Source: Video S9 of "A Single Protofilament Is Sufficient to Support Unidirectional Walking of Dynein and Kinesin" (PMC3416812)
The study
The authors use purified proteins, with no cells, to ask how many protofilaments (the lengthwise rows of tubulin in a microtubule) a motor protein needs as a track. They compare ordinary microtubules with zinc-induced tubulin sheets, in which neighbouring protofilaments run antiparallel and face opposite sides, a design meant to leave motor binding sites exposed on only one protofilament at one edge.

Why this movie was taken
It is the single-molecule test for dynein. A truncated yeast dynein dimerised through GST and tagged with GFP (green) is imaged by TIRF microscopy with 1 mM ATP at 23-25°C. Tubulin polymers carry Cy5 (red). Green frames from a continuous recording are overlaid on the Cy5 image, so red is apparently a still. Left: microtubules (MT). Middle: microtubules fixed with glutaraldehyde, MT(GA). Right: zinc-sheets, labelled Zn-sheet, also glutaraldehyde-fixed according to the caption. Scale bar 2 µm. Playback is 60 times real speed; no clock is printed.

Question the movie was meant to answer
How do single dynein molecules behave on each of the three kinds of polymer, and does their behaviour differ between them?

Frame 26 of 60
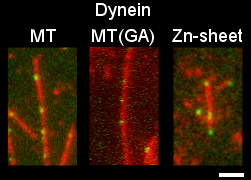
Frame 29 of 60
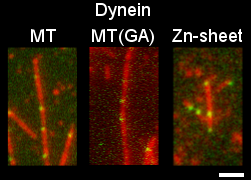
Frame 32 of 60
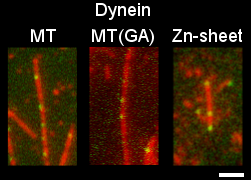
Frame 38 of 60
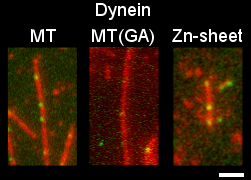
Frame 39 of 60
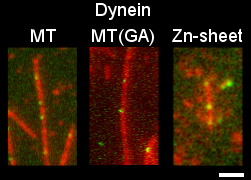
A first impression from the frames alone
Dynein walks directionally on the zinc-sheet, with two successive walkers heading the same way. Seen: a motor landing at the tip moves inward about 0.8 µm by about frame 39. The signal ahead of it covers about 0.8 µm over frames 35-48, while the opposite-end motor stays put. An earlier inner motor (frames 3-13) also crept toward that end. Known: in other work dynein steps sideways between protofilaments. Inference: if the sheet exposes only one protofilament, sidestepping is dispensable and the track has one usable polarity. The movie cannot show which protofilament is used.

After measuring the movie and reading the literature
Dynein walks one way along a zinc-sheet
On the one flat zinc-tubulin sheet filmed, four of four moving dynein signals head toward the same end, which is the result the source paper was published to report, and its Figure 3A plots these very runs.

The question is whether dynein motors on one zinc-sheet walk the same way, and whether that says anything new about a single-protofilament track.

The decisive tests for the second part cannot be run here: there is no polarity mark, no ATP-free control, no EM of this sheet and only one sheet. What follows confirms the movement, not the mechanism.

The movement is real. Four of four moving tracks on the sheet go toward the upper, persistently occupied end; none goes the other way and one, the end spot, is static. The motor landing at the lower tip covers 0.80 µm in frames 26-39 and the signal ahead covers 0.82 µm in frames 35-48, both at 66 nm per frame with sign-flip p=0.002. The other evidence is weaker: the inner motor (p=0.05) and the slow early part of the upper track (p=0.07) are not firmly distinct from diffusion, and the last run is short. Three fixed spots off the sheet drift by 0.5 nm per frame or less. The same tracker finds five of five dynein movers going one way on microtubules, and one-way kinesin on another sheet, though it misses a faint kinesin run.

The first reading needs two corrections. The upper walker was bound at frame 18, before the tip walker landed, and its 0.30 µm jump with a trailing shoulder suggests two motors. The end spot also shifts slightly outside frames 26-46.

A shared direction is expected on any polar track, and the red image is no wider than a microtubule. The one-protofilament case rests on the paper's kinesin-decorated edge, immobile motors on macrotubes and EM controls.

The finding is the paper's own. The title states it, the text describes repeated processive movement on sheets, and Table S1 gives 35±2 nm/s from 81 molecules. Figure 3A plots this recording, but it matches only after a 180-degree rotation, so the figure or the movie is time-reversed. Falling background favours the movie being forward, although two fixed spots barely dim. Speeds and one-way movement are unaffected. From the figure's time bar I infer about 1.7 s per frame, or roughly 40 and 15 nm/s for fast and slow segments.

Papers opened on dynein sidestepping use microtubules. The finding is confirmed on one sheet, ordinary, and already published; only the orientation mismatch is left over.

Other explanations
1. A microtubule or MT-like edge taken for a sheet (about 0.15). For: red width 408 nm here, 397 nm on MT, 462 nm on MT(GA), so light microscopy cannot separate them; the polymer is straight; earlier preparations had MT-like edges. Against: EM survey and mixing control; about 50% of sheets active. One-way movement would look the same.

2. Several exposed same-polarity protofilaments through folds, tears or defects (about 0.1). Folds and tears are reported. Not tested by the movie.

3. Drift, or diffusion that happened to go one way (<0.02 for B late and C). Against: fixed spots and sign-flip p=0.002. For A and early B alone, diffusion is not firmly excluded (p=0.05, 0.07).

4. The movie is reversed in time (about 0.05-0.1). Fig. 3A's zinc kymograph matches the movie only after 180-degree rotation, so one of them is time-reversed. For the movie being forward: corner green falls 38.2 to 35.9 (Spearman -0.54, p=8e-6), and the right-end and top-end spots dim. Against: the left spot (frames 1-34) and lower-right spot barely dim. One-way movement holds either way; only the end approached would swap.

5. B is one motor that jumps. Two is favoured by the trailing shoulder at frames 35-37, not proven.

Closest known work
- PMC3416812 (the source; main text, Figs 1, 3, 4, S1, S2, S4 and Table S1 opened): same movie, same runs, same conclusion. Nothing is left as new except the orientation mismatch between the movie and Fig. 3A.
- PMC4137274 (passages read): dynein-coated beads follow helical paths with sideways shifts on suspended microtubules. Differs: many protofilaments available.
- PMC6783262 (passages read): dynein passes obstacles, attributed to sidestepping. Differs: no single-protofilament track.
- PMC6978368 (passages read): off-axis 5 nm dynein steps on microtubules. Differs: no sheet.
- PMC4579568 (abstract only): dynein dimers on microtubules by cryo-EM. Differs: no sheet.

Searches returned no other single-molecule dynein study on zinc-sheets.

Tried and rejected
- Finding the track edge from the offset between green spots and the red centreline: a few tens of nm, but colour registration is unknown, so uninformative.
- Telling sheet from MT by red width: not resolvable.
- Counting motors from brightness: too noisy, display scaled.
- Treating Fig. 3A as a different sheet: rejected after 180-degree rotation matched it.
- Using small neighbouring polymers to test direction: 0 movers above threshold.
- Dimming of every fixed spot as a clock: only some spots dim; the background trend was used instead.

